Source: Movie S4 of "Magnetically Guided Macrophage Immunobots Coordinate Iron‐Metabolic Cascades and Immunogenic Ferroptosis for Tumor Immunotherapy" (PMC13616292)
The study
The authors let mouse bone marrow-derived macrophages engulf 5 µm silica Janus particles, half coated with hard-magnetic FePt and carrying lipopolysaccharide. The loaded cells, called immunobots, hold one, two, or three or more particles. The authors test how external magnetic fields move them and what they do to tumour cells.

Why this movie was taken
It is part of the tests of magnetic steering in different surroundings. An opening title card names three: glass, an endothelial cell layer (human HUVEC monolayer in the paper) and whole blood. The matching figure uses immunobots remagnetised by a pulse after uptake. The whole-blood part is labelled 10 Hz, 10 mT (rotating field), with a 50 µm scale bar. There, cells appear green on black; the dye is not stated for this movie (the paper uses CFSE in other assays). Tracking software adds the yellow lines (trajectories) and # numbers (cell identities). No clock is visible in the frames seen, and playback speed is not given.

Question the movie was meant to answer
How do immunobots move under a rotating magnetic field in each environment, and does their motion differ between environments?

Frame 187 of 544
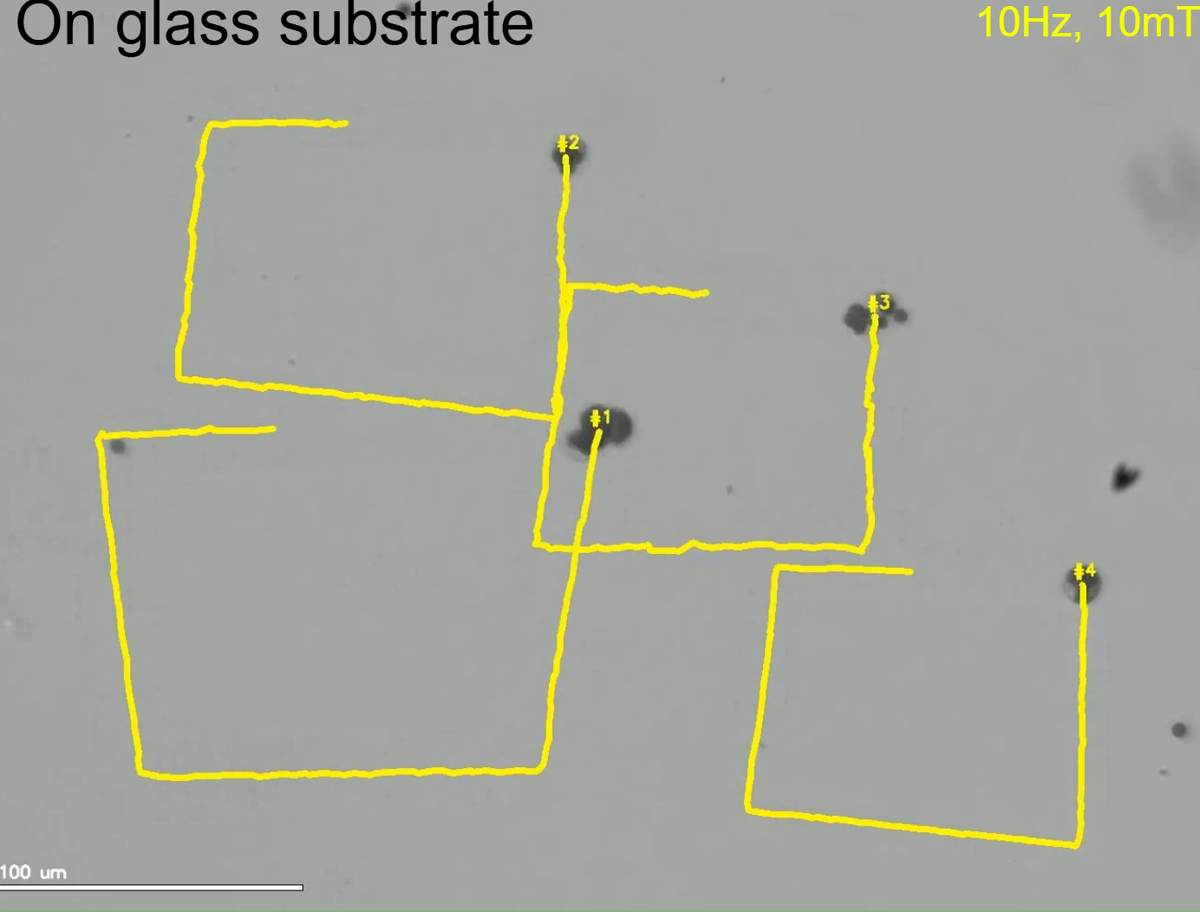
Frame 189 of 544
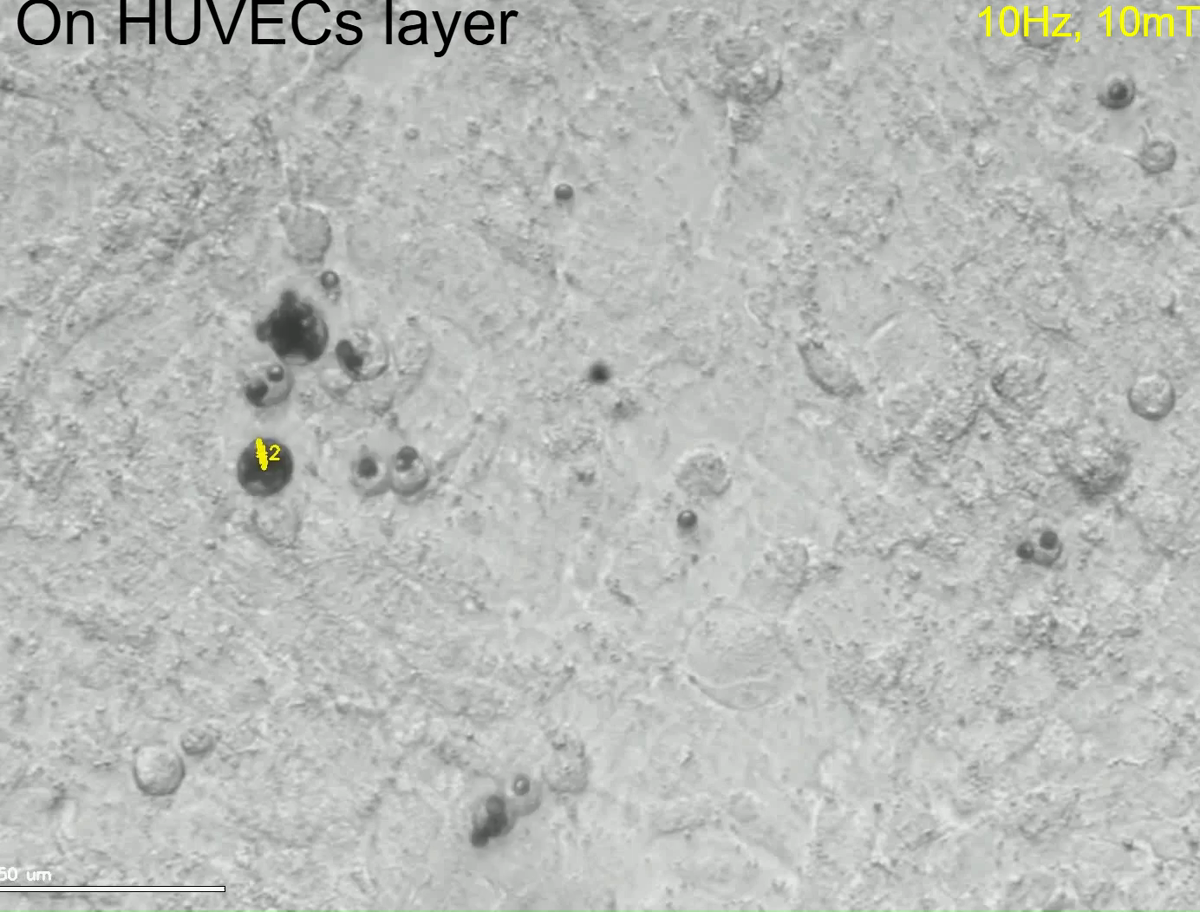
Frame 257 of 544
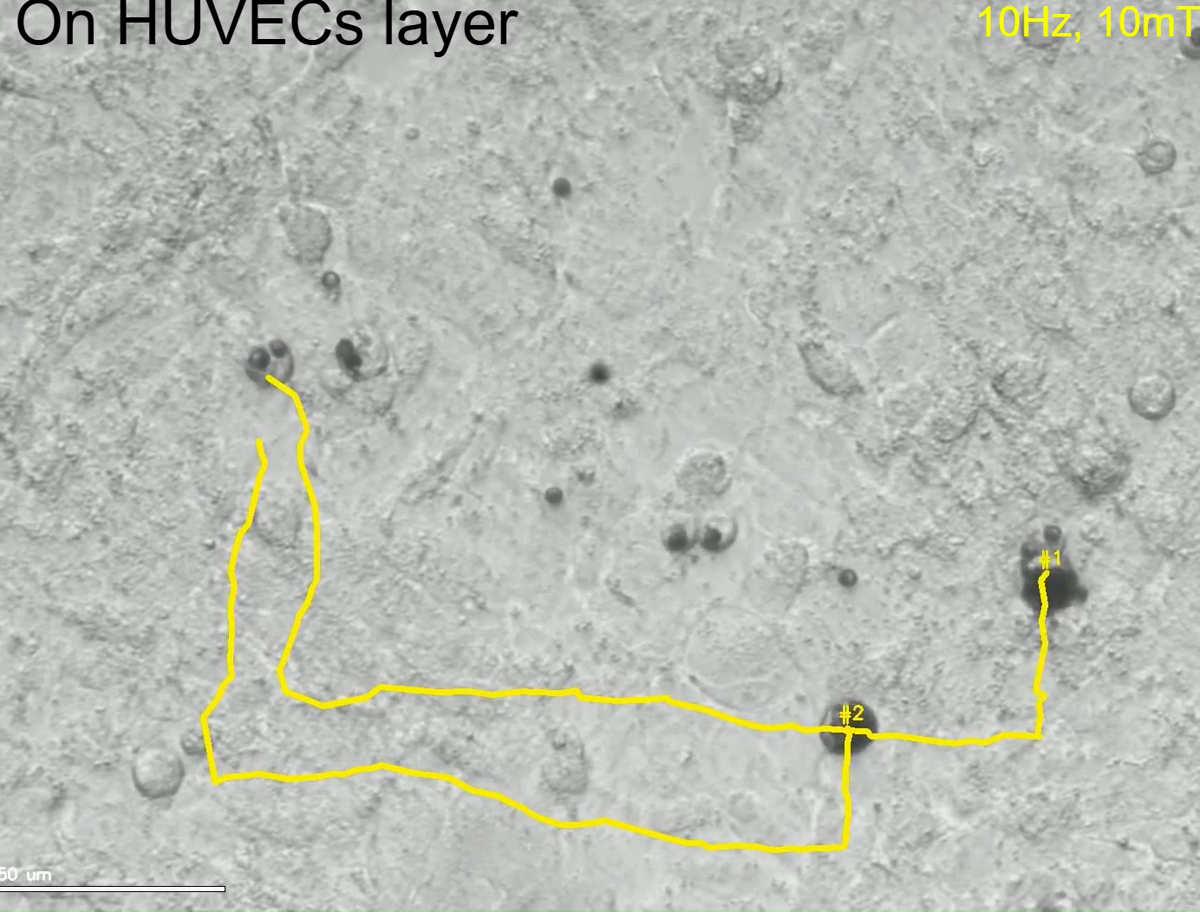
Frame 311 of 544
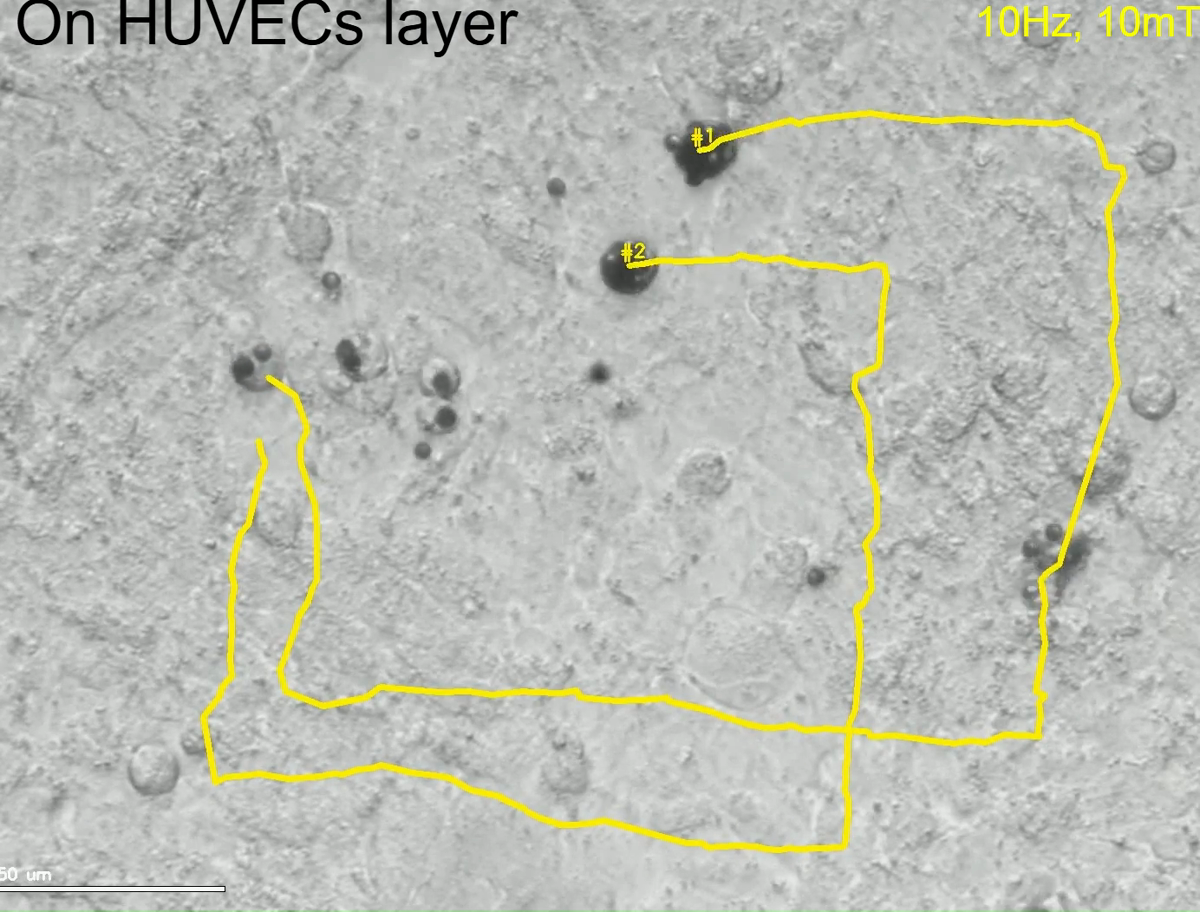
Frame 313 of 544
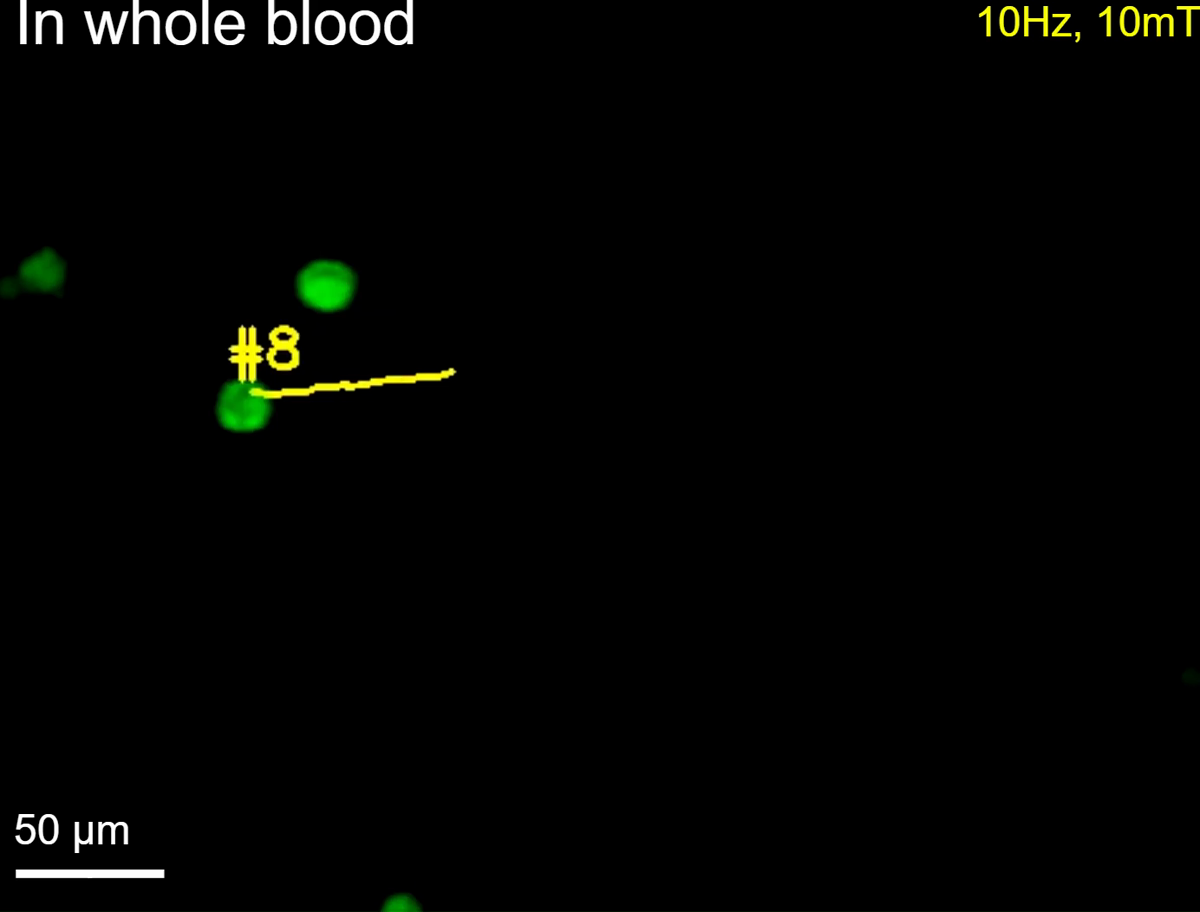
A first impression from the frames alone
A cell that appears to hold two particles barely moves while opaque, heavily loaded bodies roll away. Seen: a round macrophage with two dark bodies inside its outline stays within a few micrometres through all commands, while #1 and #2 cover hundreds of micrometres. Known: rolling needs magnetic torque to exceed adhesion and drag. Inference: on endothelium there may be a load threshold, so low-load cells become arrested residents and high-load cells become movers. A population could then sort itself by cargo number on a vessel wall. One cell cannot separate adhesion from a weak or cancelling net moment.

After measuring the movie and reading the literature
A two-bead cell stays put; one-bead cells roll
One macrophage carrying two magnetic beads stays almost in place on a blood-vessel cell layer while heavily loaded cells roll away, but cells with one bead each also roll there and some two-bead cells also stay put on bare glass, so a simple minimum-load rule does not fit and the real cause was not tested.

What decides the cause was not tested. These movies contain no adhesion block, no measurement of magnetic moment and no series of field strengths, and the image of Fig. 3 could not be opened.

The first reader's sighting is real. On the HUVEC layer a round macrophage with two dark particles ends 29 px (about 6-9 um) from its start, while #1 travels about 2035 px and #2 about 1800 px by hand reading. Background landmarks stay fixed.

The proposed minimum load does not fit the other cells in the field. Single-loaded cells travel 3 of 3, though two of them are joined and so make one unit: that pair follows all four commands over 844 px. The third, alone near the upper right edge, is held during the first command and leaves when the direction turns, moving 86 px before exiting. Multi-loaded bodies travel 3 of 3, including a tumbling two-cell cluster. A minimum load would have held the single-loaded cells first.

One count goes against my own reading: clearly dual-loaded cells travel 0 of 3. The other two shift by only 1 and 6 px and do not clearly follow commands. Three cells are few, but the pattern would also suit partly cancelling moments in two-particle cells, which the paper itself discusses. The joined pair also holds two particles as a unit, so the cleanest single-load test is one cell.

The reported cell does respond. Its particles shift (+4,+8), (+7,-4), (-4,-28) and (-19,+10) px on the down, right, up and left commands, each mainly along the command, and then stop. That looks like restraint with some torque present. Three of four tracked bare particles also stall.

On glass, in Movie S3, two dual-loaded cells and one single-loaded cell stay put while other low-load cells move. My automatic totals there failed, so these are examples and give no fraction. Stalling of low-load cells is therefore not specific to endothelium.

The paper reports faster rolling with more particles and slower rolling on HUVEC; no stalled class appears in the text read or in Figs S8 and S9. Stalling of rollers on HUVEC is known: single spheres stuck at nuclei (PMC8020797).

Best reading: cell-by-cell attachment or snagging, about 60%; weak moment about 20%; a load threshold about 5%. Seen: the displacements and the single release. Inferred: adhesion as the restraint.

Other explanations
(1) Weak or partly cancelled net moment in dual-loaded cells (about 20%). FOR: 0 of 3 dual cells travel while single and multi cells do, a pattern that vector cancellation of two moments could give; the paper proposes such cancellation. AGAINST: the matching figure uses remagnetised cells; A follows all four commands; some cells with two visible particles move on glass in S3. Moment not measured.
(2) Load threshold on endothelium, the first reader's reading (about 5%). FOR: multi bodies 3 of 3 travel and dual cells 0 of 3. AGAINST: single-loaded cells travel 3 of 3 (2 independent units), which is the wrong order for a minimum load; dual and single cells also stall on glass.
(3) Topographic trapping by the HUVEC surface (about 10%). FOR: 3 of 4 bare particles stall here; single spheres stall at HUVEC nuclei in print. AGAINST: stalls also occur on flat glass.
(4) Unidentified or mixed causes (about 5%). Artefact by drift or repeated frames is excluded.

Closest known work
PMC8020797 (passages opened) is nearest: single 8.5 um rollers on HUVEC 'stuck around the cell nuclei without any net translation' while doublets moved. Same: some rollers stall on endothelium under a rotating field with partial local motion. Differs: bare Ni/Au particles, 180 Hz, flow, shape as the variable. Left as new: only that bead-loaded macrophages also stall, and one that was held left on a change of direction.
PMC13616292 (source, opened): payload-dependent speed and slowing on HUVEC.
PMC4921872, PMC10669771 (search openings only, not opened): macrophage microrobots in general.

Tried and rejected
Retraction fibre on cell A: not separable from overlay or compression residue. Automatic path of #2: object lost, hand reading used. Automatic stayer/mover totals in S3 (225/102): invalid, mostly repeated peaks at the lower panel edge and duplicate hits. Cluster at (490,828): checked as a possible dual-loaded mover; it has three or more particles in one cell, so it is not one. Figure 3 image: not available.

